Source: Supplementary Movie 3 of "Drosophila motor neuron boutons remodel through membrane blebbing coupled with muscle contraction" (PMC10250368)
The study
The authors film motor neuron terminals on body-wall muscles of semi-dissected, unanaesthetised third-instar Drosophila larvae, and ask how the terminals change shape after strong activity. Synaptic boutons are the round swellings along a terminal. Muscles can still contract during filming, so the preparation may move.

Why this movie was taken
Most experiments stimulate with high potassium, which could be considered extreme, so light was used as an alternative. Motor neurons express the red-light-activated channel CsChrimson and the membrane marker CD4-Tomato (OK6-Gal4 driver). Stimulation was three 2-min periods of red light (3 s on, 3 s off), separated by 10-min rests; spinning disk imaging began immediately after the third. Single panel: grey/white is CD4-Tomato, the motor neuron membrane. An arrow in the first frame marks a site chosen by the authors. The printed clock runs from 00:00 to 25:30, read as min:s, so about 9 s per frame over 171 frames. Scale bar 2 µm.

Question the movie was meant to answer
After light stimulation, does the shape of the motor neuron terminal change, and if so where, how and how quickly?

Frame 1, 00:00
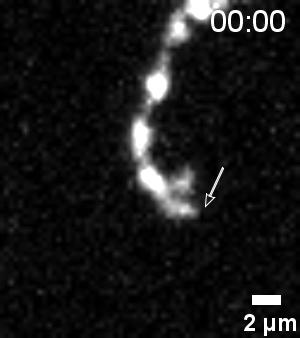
A motor axon ends here as a string of boutons lying on a larval body-wall muscle. Each bouton holds synaptic vesicles and releases glutamate onto the muscle, and thin axon segments link it to its neighbours. In this system, known from other work, the arbor adds boutons as the muscle grows, and intense activity can trigger new ones within minutes, often lacking postsynaptic structures at first ("ghost" boutons). CsChrimson depolarises the neuron in red light, so the experiment asks whether firing driven through the neuron's own membrane, without bathing neuron and muscle in potassium, also remodels the terminal.

The third light period has just ended. CD4-Tomato outlines a continuous chain of rounded to elongated boutons, about 1.5 to 3 µm long, with narrow necks between them. Past the last bright bouton, the terminal splits into two fainter, irregular processes, probably thinner or flatter and so containing less membrane, or partly out of focus. The arrow marks the space just beyond the tip of one, where no bouton is visible yet. Without a pre-stimulation frame, I cannot say whether these processes were already there or grew during stimulation. Any new outgrowth must also be told apart from muscle contraction, which would shift neighbouring boutons together.

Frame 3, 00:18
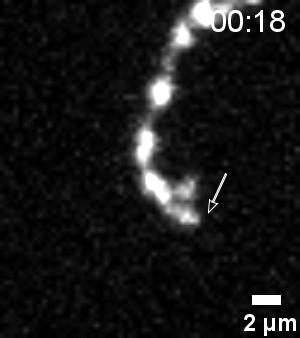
The terminal has not visibly remodelled in these first 18 s; the muscle is carrying it. The boutons along the chain all shift by about 0.5 µm in nearly the same direction, and their spacing hardly changes. That is what a small muscle contraction or relaxation, or drift of the preparation, would do to boutons anchored to the muscle surface. Growth would instead push the tip forward relative to its neighbours.

The two faint processes move along with the chain and persist. Their outlines and brightness vary from frame to frame, but neither lengthens steadily, so I would not read this as membrane extending or retracting; small focus changes could account for it. The space ahead of the marked tip is still free of CD4-Tomato, with no bouton there. If the light-driven firing has started any remodelling, perhaps through calcium entry acting on the cytoskeleton, it has not yet changed the terminal's shape at this resolution.

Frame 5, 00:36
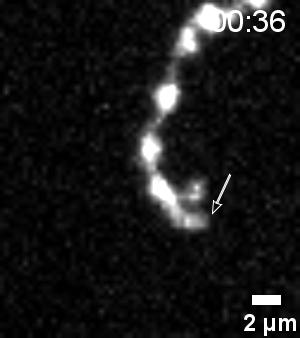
The muscle is still carrying the terminal, with no new bouton so far. Over these 18 s every bouton shifts about 0.4 to 0.6 µm in roughly the same direction, continuing the earlier drift, so slow muscle movement or settling of the preparation remains the simplest cause. This also brings the lower process closer to the marked space. Its tip advances only 0.1 to 0.2 µm more than the last bright bouton, within the frame-to-frame variation of its blurred edge, so I do not count it as growth.

The upper process now shows a thin link to the chain and a brighter, patchy end. A slight tilt or focus change could reveal that, and could also explain why one elongated bouton looks rounder. Local membrane rearrangement is possible, but these structures would need to keep changing relative to their neighbours. If the stimulation has triggered outgrowth here, it has not become visible within the first half minute.

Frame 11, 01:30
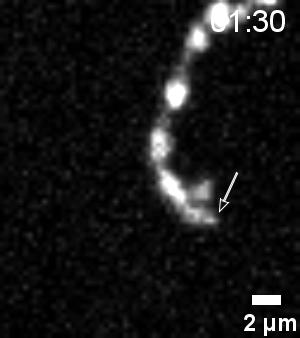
The terminal is still travelling with the muscle, and no new bouton has formed in the first minute and a half. Over these 54 s, boutons and the lower process's tip all shift about 0.6 to 0.8 µm in nearly the same direction, at about half the earlier pace. The arrow has also been moved along with them, so distance to it, which I used earlier, is not a reliable measure of growth.

One bouton, the second back from the fork, differs from its neighbours: it has been longer, dimmer and mottled since 00:45. CD4-Tomato marks membrane, so this bouton may have flattened or changed shape, but a local tilt through the focal plane would look similar.

The lower process now ends in a narrower, tapered tip, without clear net lengthening; a bright spot there at 00:54 was gone by the next time point. The upper process fluctuates between a compact patch and a thin strand. Both may be flexible membrane, but neither shows sustained outgrowth.

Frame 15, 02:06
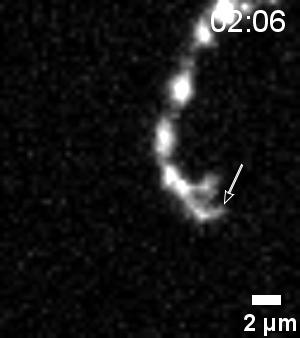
The end of the lower process appears to be swinging toward the upper one, the first change here that muscle movement alone does not readily explain. Its last 1 to 1.5 µm sloped away from the upper process at 01:39, lay level at 01:48, turned slightly toward it by 01:57 and now hooks that way. The boutons have again travelled together, by about 0.5 to 0.6 µm, whereas this tip has moved roughly 0.9 µm. The process looks bent rather than clearly longer, and no bouton has formed. Actin remodelling inside a loosely anchored process could bend it; a local twist of the muscle or a tilt through focus could too, so the hook needs to persist.

The upper process switches between a smooth patch, a patchy outline and a forked end on a thin link, without net extension. The mottled bouton has regained a bright core though it is still elongated, which favours focus over lasting flattening as the cause of its earlier dimming.

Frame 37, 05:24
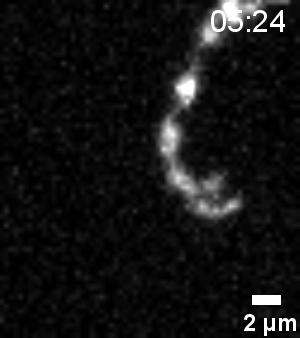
The lower process now appears to be growing slowly, the first outgrowth I would credit in this movie. Since 02:06 the boutons have moved only 0.3 to 0.6 µm, while its tip has gained about 0.7 µm on them, in small steps spread over the three minutes, a pace near 0.2 µm per minute. The whole process has also become more evenly bright and lengthened by perhaps 0.5 µm; a flattening arc into the focal plane could contribute. Actin-driven extension, or pressure from the contracting muscle pushing cytoplasm into it, could act at this speed, but CD4-Tomato cannot tell these apart.

A compact bright bead, about 1 by 0.6 µm, sat at the tip in every time point from 03:09 to 04:12 while the stretch behind it dimmed. By 04:21 the bead had merged back into a more uniform process, so membrane collected there for about a minute without forming a lasting bouton; a fainter bead at 05:06 was just as brief. The earlier hook did not persist: the tip had straightened by 02:42 and curves toward the upper process again only now. The upper process still fluctuates without net extension. All the boutons have dimmed, so bleaching or a focus shift is more likely than membrane draining from the bouton at the fork into the lower process.

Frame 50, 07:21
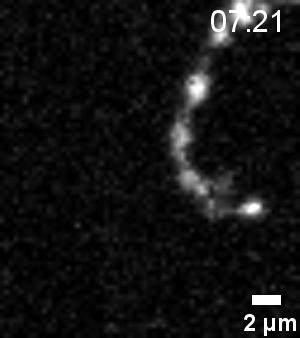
The lower process is reorganising into a bead on a thin neck, the best candidate so far for a new bouton. Its tip brightens by 05:42 and looks compact by 06:00, stretches back toward the process around 06:09 to 06:18, and is compact again from 06:27. The bead then persists through 07:21, now roughly 1.4 by 0.9 µm and at least as bright as a mature bouton, whereas the 03:09 bead faded. The stretch behind it has dimmed to a strand about 1 µm long. The tip gains about 0.9 µm on the boutons over these two minutes. Its fastest run, about 0.5 µm between 06:27 and 07:03, is several times quicker than the earlier outgrowth.

Membrane and cytoplasm have probably moved from the process into its end. Pressure-driven, bleb-like swelling would fit this burst; actin-based extension remains possible. The muscle carries the boutons about 0.7 µm in two small steps, at 05:42 to 06:00 and at 07:12 to 07:21. The first accompanies the rounding, but the fastest advance comes while the boutons are almost still, so visible muscle movement is not needed at that moment. Focus may contribute to the dimming, but the bead brightens while the nearby boutons fade. CD4-Tomato does not show whether the bead contains vesicles or release sites. The upper process fades without extending.

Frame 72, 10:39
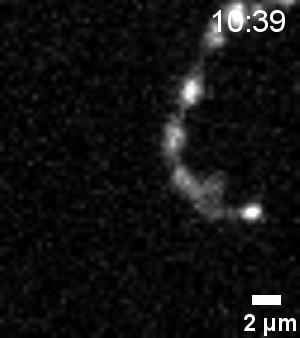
The new swelling has stabilised, which strengthens the case that it is a new bouton. It has kept its compact shape and brightness for over four minutes, outlasting the 03:09 bead. Its end gains about 0.3 µm on the boutons by 09:00, then nearly stops advancing, while the chain drifts with the muscle. At 07:57 a bright tail trails back toward the neck; by 09:00 the bead is compact again, about 1.2 by 1.0 µm, and it does not clearly grow afterwards. Whatever filled it, pressure or actin-driven extension, has probably come into balance with membrane tension and cortical resistance.

A faint strand still joins the bead to the chain, so it has not visibly detached. Behind it, membrane at the fork has become broader and more diffuse, perhaps by flattening or a focus change. The upper process brightens and reshapes repeatedly, so its earlier fading was not lasting retraction. Whether the bead has acquired vesicles or release sites remains unknown.

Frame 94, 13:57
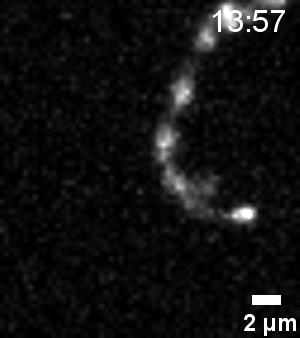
The new bouton is holding its position, with membrane still rearranging between it and its neck. Nearly eight minutes after it first rounded up, it remains the brightest compact structure near the end of the terminal. The boutons behind it have drifted about 0.65 µm with the muscle and it has followed, gaining at most 0.1 to 0.3 µm on them, too little to call growth.

Its shape is not rigid: at 11:15 it stretched and tapered back toward the neck, by 11:42 it was rounded, and a short tail appears again at 13:57. Brief tension along the neck, or membrane and cytoplasm passing through it, could do this. A faint strand still links it to the terminal at several time points, so it probably remains attached.

The upper process alternates between a thin pointed finger, clearest at 12:18, and a diffuse patch, without net outgrowth. Outgrowth therefore remains confined to one site; whether the bouton is maturing into a synapse cannot be judged from a membrane marker.

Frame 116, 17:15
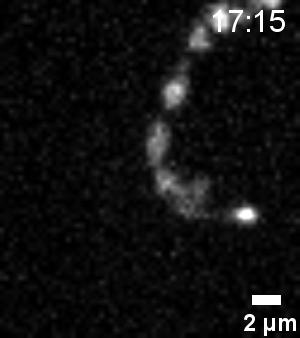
The new bouton is moving away from its parent terminal again, so its connecting neck is lengthening rather than staying fixed. The older boutons drift steadily about 0.5 to 0.6 µm with the muscle, but the new one stays nearly still, ending up roughly 0.6 to 0.8 µm farther from them. This is gradual over the three minutes, at about the pace of the 02:06 to 05:24 outgrowth. Active extension could produce this, but so could a bouton tethered differently from the chain, with its neck drawn out as the muscle moves. Because it no longer follows the muscle's drift, I slightly favour tethering.

The bouton keeps its size and brightness, so the longer neck has not visibly drained it. A continuous strand shows at 15:36 and a short tail at 16:39, so it probably remains attached, though the link is barely detectable at 17:15. The upper process rounds briefly at 15:36, then becomes diffuse again without forming a second bouton.

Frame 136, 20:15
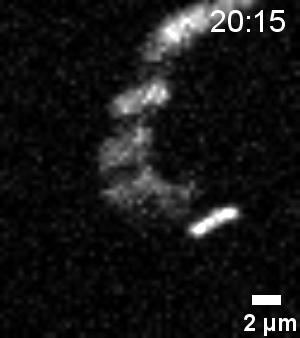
The muscle is twitching, and the terminal is riding on it. At 20:15 every bouton is drawn out along nearly the same diagonal, consistent with about 2 to 2.5 µm of movement while this one time point was recorded. The new bouton's rod shape is therefore a motion smear, not elongation, and the apparent broadening at the fork is probably the same effect. Residual firing or spontaneous muscle activity could be the cause.

The twitch is also a mechanical test: the new bouton is displaced about as far, and in the same direction, as the older ones. It must be coupled to the muscle or pulled through its neck, which weakens my earlier preference for a tether that ignores muscle movement.

Before the twitch, the neck had almost stopped lengthening. From 17:15 to 19:48 the chain drifted about 0.4 to 0.5 µm and the new bouton followed, gaining only 0.1 to 0.2 µm. It briefly tapered toward its neck at 18:18 and was compact again by 19:12. The upper process formed no bouton.

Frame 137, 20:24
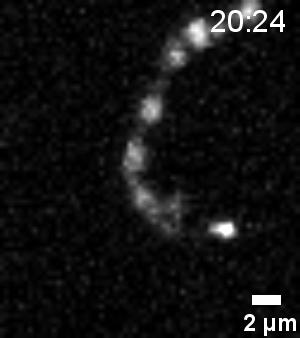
The muscle has come out of its twitch and the terminal has regained its shape within one 9-s time point, so the stretching was motion and not remodelling. The older boutons are again separate and rounded to oval. The new bouton has returned from a rod to a compact body about 1.3 µm across, with a short tail toward its neck. The broad band of membrane at the fork has narrowed too, supporting a smear there as well.

Measured from the same end of their smears, the new bouton and an older one have shifted by nearly the same amount, about 1.3 µm. The twitch therefore neither visibly pulled the new bouton away nor drew it back, so it is mechanically coupled to the muscle, the terminal, or both. The tail fits a surviving attachment, but no continuous neck shows across the gap of roughly 2 µm, so I cannot confirm one. The upper process remains faint and branched, with no bouton.

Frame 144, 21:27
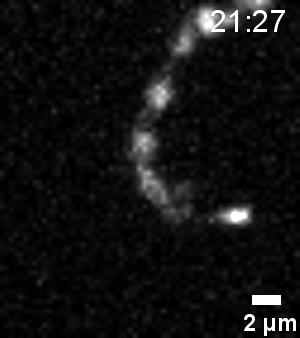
The new bouton is still riding with the muscle and is probably still attached to its parent. The older boutons creep along together until 21:18, then jump about 0.7 µm within the next 9 s, a total of about 1.1 µm and probably another small muscle contraction. The new bouton follows in nearly the same direction but goes 0.2 to 0.4 µm farther, almost all in that last step.

It was compact at 21:00, with a short tail at 21:09 and 21:18, and is now drawn out along its neck axis to about 2.5 µm including the tail. The older boutons are not stretched this way, so motion smear alone explains it poorly; tension on the neck, or membrane pulled into it, may contribute. One time point cannot show lasting elongation, and similar tails have come and gone before. The tail and faint signal narrow the unlabelled gap to roughly 1.2 µm, favouring attachment. The upper process stays diffuse, without a bouton.

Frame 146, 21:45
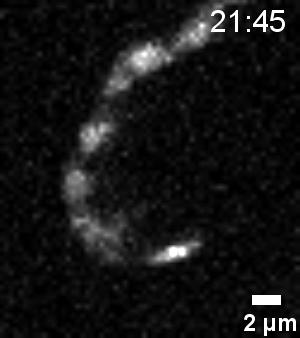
The muscle is contracting or shifting again, more strongly than before, and it carries the new bouton with the parent terminal. By 21:36 the older boutons have sprung back about 0.7 µm, undoing the 21:27 jump and returning to within 0.2 µm of their 21:18 positions, as a twitching muscle would after relaxing. In the next 9 s they jump 4.5 to 4.8 µm. The new bouton makes nearly the same trip, about 4 µm, ending perhaps 0.4 µm farther from the chain than at 21:36, too little to read as tearing given the smear.

Its elongation at 21:27 was temporary: by 21:36 it was compact again, with a short tail. At 21:45 it is a spindle of about 3 to 3.5 µm, pointed at both ends. Movement during recording probably contributes, since the older boutons and fork also look broader or drawn out roughly along the direction of travel. The spindle is tilted from that path, however, so some real stretching along the neck is possible; whether it rounds up again will help decide. The upper process remains faint, without a bouton.

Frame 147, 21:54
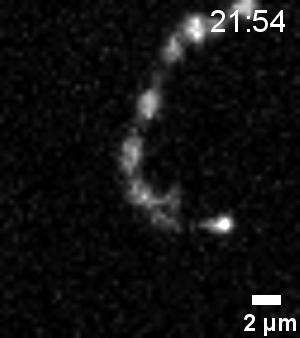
The muscle has relaxed from its strong contraction, and the new bouton has come through it rounded and in all likelihood still joined to its parent. The older boutons have moved back by 4.3 to 4.5 µm, opposite to the previous jump, and lie within about 0.4 µm of where they were at 21:36, with compact outlines again. The new bouton returns by about 3.8 µm, and its spacing from the chain is again what it was before the contraction, within 0.1 µm. The slight extra distance at 21:45 was therefore elastic strain or smear, not growth or tearing.

The spindle has collapsed into a body about 1.3 µm across. Its forward point is gone, so most of that elongation was motion or brief strain rather than growth. Only the tail toward the neck, about 1 µm long, persists. That one-sided teardrop fits membrane held under tension by a thin neck. A faint spot lies in the 1 µm gap between tail and lower process, favouring attachment without proving it.

The upper process is again resolved as a branched end on a thin link, with no bouton.

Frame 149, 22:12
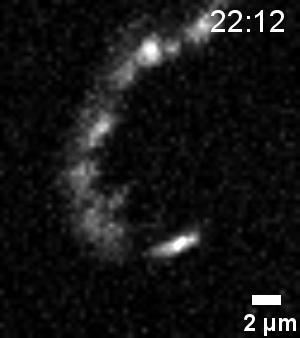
The muscle is contracting again, and the new bouton is being carried with its parent terminal rather than growing. The older boutons creep together by about 0.5 µm up to 22:03, then jump another 3 to 3.5 µm within 9 s, in nearly the same direction as at 21:45, so this is probably a second strong contraction. The new bouton makes nearly the same trip, about 3 µm, and its centre ends within about 0.4 µm of its former spacing from the chain, so this pull too does not tear it away.

It was still compact, with a short tail, at 22:03, but is now a rod of about 3 to 3.5 µm lying close to the line of travel. The older boutons gain a diffuse halo, so movement during recording explains most of this rod. Some brief strain along the neck is possible, and recovery of the round shape would argue against lasting elongation.

The neck is not visible across the gap, so attachment remains probable only. The upper process is faint and shows no bouton.

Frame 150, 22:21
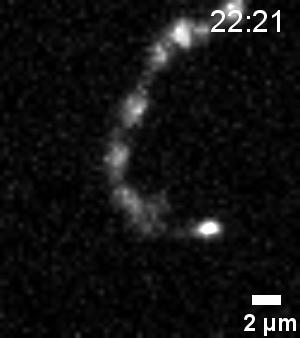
The muscle has relaxed again, and the new bouton has recovered its compact shape within one 9-s time point, so the rod at 22:12 was mostly motion, with at most brief elastic strain, and not lasting elongation. It is again an oval of about 1.5 by 1.1 µm, and its membrane signal looks brighter, probably because it is no longer smeared along the path of travel. The older boutons and the fork have also lost their diffuse halo.

The whole terminal has swung back by 2.6 to 2.8 µm, opposite to the previous jump, to within about 0.6 µm of its 22:03 position. The new bouton makes nearly the same return, and its spacing from the chain is back to its 22:03 value within about 0.1 µm. Two contractions and recoils have therefore neither dislodged it nor lengthened its connection.

A very faint strand of CD4-Tomato now spans most of the roughly 2 µm between the bouton and the lower process. This strengthens the case for a thin surviving neck, although its signal is close to background. The upper process remains faint and irregular, without a bouton.

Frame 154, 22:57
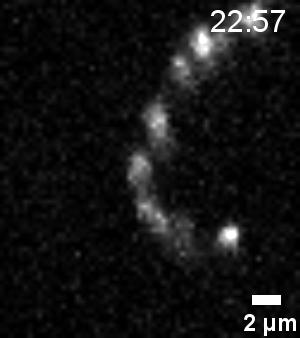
The new bouton keeps riding with the muscle, and nothing further grows. From 22:21 to 22:48 the older boutons and the new one creep together by about 0.7 µm. In the next 9 s the muscle changes direction and shifts the older boutons by 1.2 to 1.6 µm. The new bouton follows by about 1.2 µm, ending perhaps 0.3 µm nearer the last bright bouton, too little to call retraction given the blur.

Several older boutons now trail diffuse membrane signal in the direction of this shift, and the new bouton has a faint skirt the same way, so movement during recording explains most of the fuzziness and probably its dimming. Until 22:48 it was an oval with a short tail toward its neck; it is now rounder and that tail is lost, possibly because tension eased or the bouton tilted.

The faint strand seen at 22:21 is no longer clear, so attachment remains probable. The upper process, branched at 22:30 and 22:48, is diffuse again, without a bouton.

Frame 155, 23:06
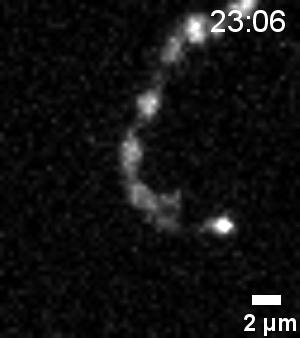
The muscle has recoiled from its brief movement at 22:57, and the terminal has regained its shape within 9 s. The older boutons shift together by about 0.9 to 1.4 µm, roughly opposite to the smear they showed then. Their membrane outlines are compact again and the thin necks between them are resolved, so the earlier broadening was motion and not swelling.

The new bouton makes the same return but covers only about 0.7 µm. This leaves it roughly 0.5 µm farther from the last bright bouton, mostly undoing the apparent approach at 22:57. I read this as slack in a flexible neck plus residual blur, not new growth.

Its tail, about 1 µm long and pointing toward the lower process, has returned, so losing it at 22:57 was temporary. A teardrop that re-forms as the spacing increases fits tension through a surviving neck. Very faint signal in the remaining gap of about 1 µm supports attachment without proving it. The upper process again shows a short, branched finger, without a bouton.

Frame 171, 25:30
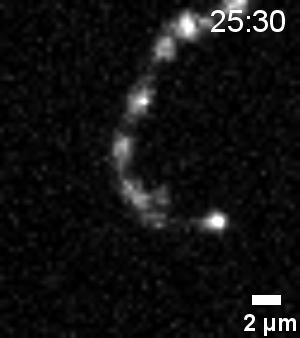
The muscle has settled, and the new bouton ends the movie intact at the end of its terminal. Over these 2 min 24 s the older boutons creep together by about 0.6 to 0.7 µm without another jump. The new one follows by about 0.5 µm, so any gain in spacing, at most 0.2 µm, is too small to call growth. It stays compact and bright at about 1.3 to 1.5 µm, while its tail shortens and re-forms. Faint CD4-Tomato again dots the gap to the lower process, favouring a thin surviving neck. The upper process fluctuates without forming a bouton.

The terminal therefore changed shape at one site: slow outgrowth after 02:06, then rounding from 05:42 and a quick advance between about 06:27 and 07:03, giving a bouton that has lasted about 19 min. That rapid phase fits pressure-driven, bleb-like filling, perhaps helped by muscle contraction, but this marker cannot exclude actin-driven extension or show synaptic function. A companion movie without stimulation also shows boutons forming, and in other work red-light CsChrimson stimulation raised the number of new boutons about threefold rather than from zero (PMC8631638). Light is therefore a plausible trigger here, but one terminal cannot show that it was the cause.

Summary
A motor axon releases glutamate onto the muscle from a chain of boutons, and strong firing can remodel this arbor. After light-driven firing, the muscle first carries the terminal without clear remodelling. Between 02:06 and 05:24 the lower of two faint terminal processes gains about 0.7 µm on the boutons; a bead at its tip from 03:09 to 04:12 merges back. From 05:42 the tip rounds up again, and by 06:27 it is a lasting bead. It then advances about 0.5 µm by 07:03, the fastest growth in the movie, while the stretch behind thins to a strand. The new bouton stabilises by about 09:00. Its neck lengthens by another 0.6 to 0.8 µm between 13:57 and 17:15, as the older boutons drift with the muscle. A twitch at 20:15 leaves the terminal displaced by roughly 1.5 µm. Two stronger contractions, at 21:45 and 22:12, pull it 3 to nearly 5 µm and it springs back within 9 s each time; a smaller shift at 22:57 also mostly reverses. The new bouton recovers its shape and spacing each time and persists to 25:30, probably still attached. The upper process fluctuates without forming a bouton.

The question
Yes, the terminal changes shape, at one end: a pre-existing process extends over about three minutes, then its tip rounds up and pushes outward within about a minute and a half, and the bouton lasts about 19 min. The 00:00, 05:24 and 25:30 frames show this most directly, with 05:42 to 07:21 covering the rounding.

The movie answers where and how quickly clearly, but how only partly. Rapid rounding suggests pressure-driven, bleb-like filling, but CD4-Tomato cannot exclude actin-driven extension. There is no pre-stimulation frame, and the paper's unstimulated movie also shows boutons forming, so this terminal alone cannot show that light was the trigger. In other work, CsChrimson stimulation raised ghost boutons from 1.7 to 4.7 per junction (PMC8631638), which makes it plausible. Synaptic function is not shown.

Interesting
1. The bouton's fastest advance, 06:27 to 07:03, comes while the older boutons are almost still, whereas the large contractions after 20:15 produce no second one. Visible muscle movement may not suffice; a weak cortex or recent firing may also be needed. I am moderately sure of the contrast, less of its meaning, since muscle can raise pressure without moving. Blocking muscle contraction, and imaging actin with muscle movement, would test it.

2. The new bouton becomes brighter than its parents, which dim. It may be rich in folded membrane, or simply sit nearer the focal plane; bleaching probably adds to the parents' fading. New boutons in the unstimulated movie also end up brighter than their parent, which hints that this belongs to young boutons and not to light stimulation. I am sure of the difference, unsure of the cause. Full z-stacks with a cytoplasmic marker, then electron microscopy, would separate these.

3. Strong muscle movements appear only about 20 min after stimulation. CsChrimson responds best near 590 nm (PMC8631638) and probably absorbs light typically used to excite Tomato, so imaging itself might make the neuron fire. The 20 quiet minutes under the same imaging argue against a simple version of this, and spontaneous activity is equally possible. This is speculative. Recording muscle potentials during imaging, with and without the channel or its retinal cofactor, would tell.

